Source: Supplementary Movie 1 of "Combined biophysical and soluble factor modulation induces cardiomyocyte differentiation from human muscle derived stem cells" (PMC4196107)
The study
The authors grow human skeletal muscle derived stem cells (MDSCs) in linear collagen/Matrigel constructs called artificial muscle tissue (AMT), about 0.5 million cells in about 200 µL each. They compare flat culture, plain AMT, AMT given four soluble factors (miR-206 inhibitor, IWR-1, lithium chloride, BMP-4), and AMT made from pre-formed cell aggregates plus the four factors. Cultures are kept for up to 14 days.

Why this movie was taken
It is part of the functional description of the constructs, showing an AMT in culture. It is a single-panel view that appears to be plain transmitted light; the amber colour is not described as a marker or reporter. The caption says only "AMT", so the protocol (with or without factors or aggregates) and culture day are not known. No electrical stimulation is mentioned for this movie. Frame interval and scale are not given, and there are no labels or clock in the frames. The paper does not say what the different regions of the view are.

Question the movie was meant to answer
What activity, if any, does the tissue show when left unstimulated, and what is its pattern in space and time?

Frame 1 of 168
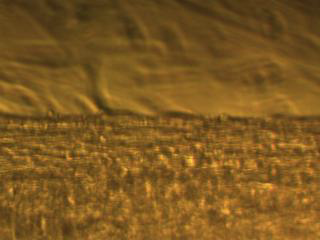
The dense, finely streaked band is most likely the artificial muscle: human muscle-derived stem cells that have gripped the collagen/Matrigel, squeezed it compact and pulled it taut. Its fine streaks run parallel to a sharp, nearly straight free edge, as expected when cells and collagen align along the line of tension in a gel held at its ends. Deeper in, the texture is more granular and single cells cannot be resolved, so fusion into myotubes and sarcomeres cannot be judged. The smooth, blurred folds beyond the edge are probably out-of-focus culture support or loose matrix.

In contractile muscle cells, a rise in cytosolic calcium lets myosin pull on actin. Cultured skeletal myotubes can twitch without a nerve, often independently of their neighbours, whereas cardiac-type cells fire rhythmically and share the impulse through gap junctions. The four factors act on Wnt and BMP signalling and on miR-206, which favours skeletal differentiation, so they were probably chosen to shift cell fate, though this construct may not have received them.

Unstimulated movement would therefore be informative: does the tissue pull at all, regularly, and together or in patches? This single frame shows an organised, taut-looking tissue, but cannot tell rest from contraction; it serves as the reference position.

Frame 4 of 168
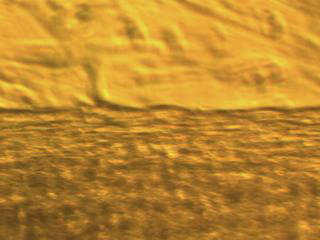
The tissue has moved suddenly, most likely because contractile cells in the construct fired and pulled on it. After no visible movement at first, the granular interior slid obliquely, along the tissue's long axis and toward the free edge. The edge was still in place as the interior began to smear, then followed outward. Landmarks across the visible band shifted in the same direction by broadly similar amounts, while the structures beyond the edge stayed put, which rules out stage or camera movement. Those structures are therefore more likely the support than matrix gripped by the tissue.

Such coherent motion could mean that many cells contracted together, or that a stronger region out of view dragged this part passively through the shared collagen. The outward edge shift may be thickening as the tissue shortens, or simple sideways displacement. The finer, longer streaks are partly motion blur, so they do not show new alignment. A mechanical disturbance remains possible until the tissue recoils and repeats the movement. The overall brightening is an exposure change, not a tissue response.

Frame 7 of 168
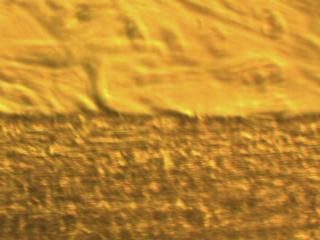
The pull along the tissue's axis is still being held, although the outward part of the movement is already fading. From the last posture the interior and edge slide a little further lengthwise, reach their furthest point over the next two frames and have only just begun to come back in the latest one. Over the same frames the edge and the grains deeper in withdraw steadily inward together, until the edge sits slightly inside its starting line and uncovers a little more of the motionless support. As the lengthwise motion stops, the smeared streaks resolve into compact grains, which confirms that part of the earlier streaking was motion blur.

The outward shift is therefore not simply a measure of muscle force, because it disappears while the lengthwise displacement stays near its peak. The force may act off-axis, or regions outside the view may be reaching their peaks at different times.

In muscle cells generally, relaxation follows when calcium is pumped back into the sarcoplasmic reticulum and myosin releases actin; passive elasticity then restores length. That phase is only starting here. The shared motion shows that this stretch is mechanically coupled, but not that its cells are electrically coupled. A single knock could also give a push and rebound, so repetition remains the key test.

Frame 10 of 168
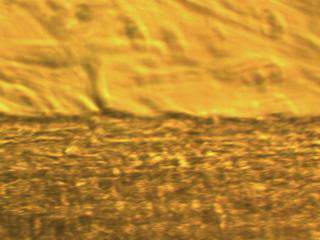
The tissue is still recoiling, and the movement now runs mainly along its long axis, as expected if stretched collagen and the end attachments are restoring its length while muscle force fades. Landmarks near the free edge and deeper in slide lengthwise together, shifting only slightly inward, and the edge withdraws a little further from the motionless support. The slide continues through every frame but seems to slow in the last one, where the grains look crisper; most of the long streaks before that were motion blur.

Because neighbouring landmarks travel similar distances, this stretch moves nearly as one piece, with no clear local shortening. It is therefore probably being carried by force changes elsewhere along the construct, although uniform relaxation cannot be excluded. A smooth return without reversal fits falling muscle force plus viscous drag from the gel, but passive rebound after a knock would look similar. No second contraction has appeared, so rhythm remains untested.

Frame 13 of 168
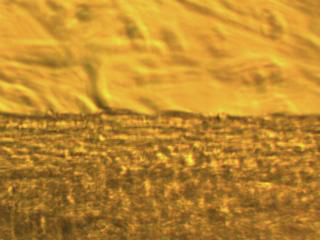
The construct is settling after its recoil, as expected when little active force is changing and the stretched matrix approaches mechanical balance. Landmarks near the free edge and deeper in keep sliding lengthwise in the same direction, but by smaller steps each frame, and by the end the tissue has almost stopped. The inward withdrawal has given way to a small outward shift of both edge and interior, most of it early in this interval. This could be slight elastic rebound or the curved path of a construct pivoting on its attachments; it is too small and too quickly fading to count as a second contraction.

A decelerating approach without obvious oscillation fits a soft, well-damped collagen gel whose muscle cells are relaxing, although I cannot see calcium or measure force. The sharper grains reflect reduced motion blur, and the fine crosswise texture should not be read as sarcomeres. One twitch-like cycle is nearly complete; whether it repeats remains open.

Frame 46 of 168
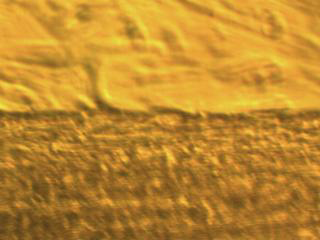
The construct is beating by itself. Three more twitches have followed the first, spaced about 12 to 13 frames apart and with nothing visible to trigger them, so repeated firing of contractile cells now explains the movement far better than a single knock. In each, the tissue jerks outward and much further along its axis within about two frames. The outward part fades first and the lengthwise pull returns more slowly. The current frame catches the newest twitch early in its recoil, with nearly the same lengthwise displacement as a dozen frames earlier but with the edge lying a little further out.

The lengthwise stroke repeats within about a tenth from beat to beat, while the sideways return does not. After the second twitch the edge swings inward roughly as far as it had jerked outward, whereas after the third it turns outward again early. The tissue also settles slightly further along in the relaxing direction than at first, so its rest posture is similar but not fixed.

Quick pull and slower return fit a calcium-triggered twitch followed by calcium reuptake and elastic recoil. Landmarks at the edge and in the interior again shift by similar distances, so this stretch moves as one piece and is probably pulled from outside the view. A pacemaker-like, cardiac-type coupling is plausible, but skeletal myotubes can also twitch repeatedly, and shared matrix alone could synchronise the motion.

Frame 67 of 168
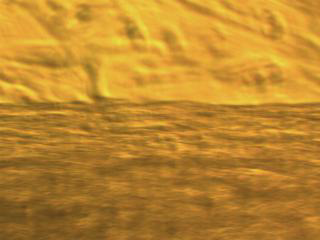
The construct is keeping a steady beat, which supports a recurring pacemaker-like trigger over scattered, independent twitches. Strongly pulled postures recur twelve frames apart, with almost the same edge position and texture. The previous frame's posture also returns after about twelve frames, close to the earlier interval, so regularity now rests on several beats.

Each beat ends in a long recoil. Edge and interior landmarks first withdraw inward while sliding lengthwise, and the slide gathers speed before slowing. In the cycle just ended the edge then drifted outward again as the slide faded, so the tissue was not quite still when it snapped outward within about two frames. Each twitch starts only once lengthwise relaxation is nearly complete, and its stroke is nearly the same as before, with no sign of summation or fatigue.

In cardiac-type cells, spontaneous depolarisation and gap junctions can produce such constant, all-together beats, but a dominant group of skeletal myotubes pulling on the shared matrix could look the same. The streaked, smoother texture at the pulled posture recurs each beat, so it probably reflects motion blur or a shift in depth, not new alignment.

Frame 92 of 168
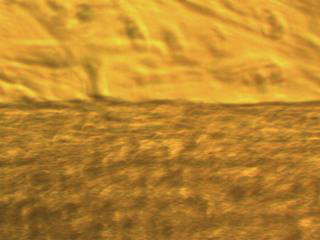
The construct is still beating at nearly the same interval, with two more twitches 12 to 13 frames apart, which fits a stable pacemaker-like trigger. The current frame catches the newest twitch close to its furthest outward position, just after onset. The tissue was near rest only two frames ago and has already covered more than half of its usual lengthwise stroke. The previous twitch had nearly the same lengthwise stroke, so the muscle shows no fatigue. The lengthwise resting position before firing was also nearly unchanged, so there is no sign of lasting shortening or slipping attachments, although the edge lay slightly further in before the newer twitch.

Each twitch is brief within the cycle. After the previous jerk the edge withdrew within about three frames, the lengthwise slide faded, and the tissue moved only slowly before firing again. Muscle cells probably clear most of their calcium in that pause, which would keep beats separate rather than fused into a tetanus.

The jerk may not be perfectly uniform: one frame ago the deep tissue smeared heavily while grains near the edge remained recognisable. Deeper cells are perhaps pulling harder or faster, shearing the margin along, although a focus shift or the camera recording rows at slightly different times could contribute. No wave or independently twitching patch is visible, but neither cardiac-type coupling nor cell identity can be settled from motion alone.

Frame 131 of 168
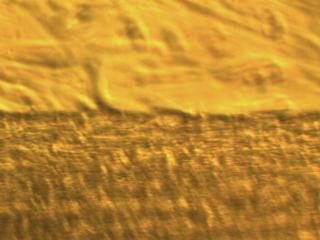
The construct is still beating at its earlier interval, so the trigger, and the calcium and ATP supply that each twitch needs, are probably holding steady. The tissue returns to almost the same posture after twelve frames, with edge and coarse grains back in place at every depth; nothing suggests fatigue, growing tension or slipping attachments.

Each beat follows a loop. From near rest, the tissue jerks outward and lengthwise within about two frames. The edge then withdraws while the lengthwise displacement stays almost at its peak, the phase seen now. Only afterwards does the tissue slide back in shrinking steps. This weakens my early idea that the outward shift is thickening during shortening, since thickening should fade along with the lengthwise pull. More likely the force is off-axis and bends the construct, or distant regions relax at different times.

The whole band, margin included, smears during the jerk, so evidence for deeper cells pulling harder is weak. This stretch moves together, but matrix coupling alone could explain that.

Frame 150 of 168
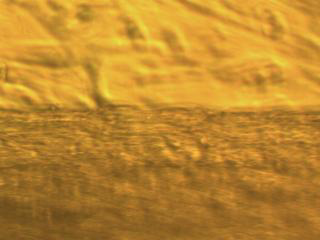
The construct is still firing spontaneously, now at 11 to 12 frames per beat, and its lengthwise rest position returns almost unchanged. A recurring trigger and sustained calcium handling and ATP supply remain the best reading. A new twitch is starting now.

Tissue away from the margin smears obliquely while grains near the edge are still recognisable, and a weaker version appeared as the previous beat began. The offset is less than one frame. Around the height of that previous pull the deeper tissue lay only slightly further along the axis than the margin. Inner cells may pull a little earlier or harder, with the matrix dragging the margin along, but poorer focus at depth or a camera recording the margin's rows first would also make the deep tissue seem to lead. A brief lag does not show electrical conduction.

The sideways movement does not simply follow the lengthwise recoil. The slide begins while the edge is still withdrawing. Then, late in the previous recoil, the whole band swings outward within about two frames, nearly as far as a twitch moves it outward, while the lengthwise slide continues toward rest. Passive recoil of a well-damped gel should be slower than this, so a second region may be pulling at its own time, although a sudden release or swing on the attachments is possible.

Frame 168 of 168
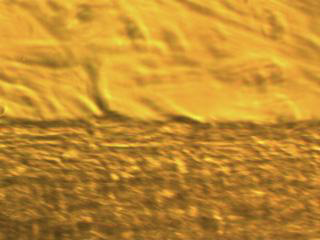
The construct ends the movie still beating on its own, so a recurring trigger remains intact and each twitch is still followed by nearly full relaxation. It completes another cycle: from a slow, nearly still approach to rest, the band jerks outward and lengthwise within about two frames, a little over 11 frames after the previous twitch. The edge then withdraws while the lengthwise slide begins. The final posture closely matches that of twelve frames earlier, and the lengthwise stroke stays in its earlier range, with no sign of fatigue or lasting shortening.

Deep tissue again smears just before the margin as the twitch begins, but a camera that records the margin's rows slightly earlier would produce much the same lag.

The unstimulated tissue is therefore rhythmically active, moving nearly as one mechanical unit with no visible independent patches. Cardiac-type pacemaking with gap-junction coupling would explain this well, but synchronised skeletal myotubes, or a pacing region out of view pulling through shared matrix, could too. The choice may not be either-or: in similar human muscle-derived stem cell constructs, cells made cardiac troponins together with fast skeletal myosin, and the tissue beat spontaneously from about the first week [PMC3984572]. Calcium imaging or gap-junction block would help separate the explanations.

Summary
The construct behaves as a small spontaneously active muscle. Contractile cells probably use calcium-triggered actin–myosin force to pull on the collagen/Matrigel, whose elasticity then helps restore the tissue as force falls. Its streaked margin suggests aligned cells and matrix, though neither fusion nor sarcomeres can be seen. It beats 14 times, with the pull arriving near frames 4, 17, 30, 42, 55, 67, 79, 92, 104, 116, 128, 139, 151 and 162. In each beat the band jerks outward and lengthwise within about two frames and then recoils more slowly, while structures beyond the margin stay still. The lengthwise stroke, about 8% of the field width, is two to four times the outward jerk and varies only by about a tenth either way with no decline. Intervals shorten from about 13 frames to 11–12. The rest posture is less constant: it shifts lengthwise in the relaxing direction by about a tenth of the stroke, mostly over the first four beats, and sways sideways from beat to beat. No beat is missed, and twitches do not fuse, so neither failure nor tetanus is apparent.

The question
With no stimulation mentioned, the tissue contracts repeatedly and nearly regularly, about once every 11–13 frames, as brief twitches followed by longer recoil. In space, margin and interior move almost together, with no visible travelling wave or independent patch. Near the peak of the pull the visible stretch has hardly changed length along its axis (well under 1%), so it is mostly carried along by shortening that lies outside the view. The movie therefore answers clearly for the presence and rhythm of movement (frames 4, 46, 131 and 168) but only partly for spatial pattern. Rate per minute cannot be given without a frame interval. Motion alone cannot identify cardiac-type cells, gap-junction coupling or an effect of the four factors. Other work narrows the options without settling them: primary human myotubes without nerves typically do not contract spontaneously [PMC7909653], whereas similar muscle-derived stem cell constructs beat by day 7, co-express cardiac and skeletal proteins and contain both synchronised and unsynchronised calcium transients [PMC3984572].

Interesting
First, the beat interval shortens by about 10%, while the duration of each twitch at half its stroke shows no clear trend. The time between twitches is therefore what shrinks, as expected if the pacing cells speed up, perhaps through warming or a medium change. I am fairly sure of the shift and unsure of its cause; time-stamped recordings at controlled temperature would test it. The rhythm here varies by about 5%, against about 19% in the paper's calcium recording from a beating construct made with aggregates and the four factors, so steadiness may differ between constructs or days.

Second, the sideways recoil varies although the lengthwise stroke repeats. In some cycles, including the first, third and eleventh, the margin turns outward early; in others it withdraws further. In the twelfth (frames 146–148) the whole band swings outward within two frames, late in recoil. A second group of cells may pull at variable times, or the construct may swing on its attachments. I am confident of the variation, which appears at every depth followed, but not of the cause. Whole-construct calcium imaging with force recording would separate these.

Third, the tissue follows a loop, with outward displacement fading before the lengthwise pull. Thickening is an unlikely reason, since the band if anything narrows slightly near the peak. Force may be off-axis, or regions may relax at different times. I am moderately confident; two-dimensional strain mapping of the whole construct, repeated after gap-junction block, would test it.

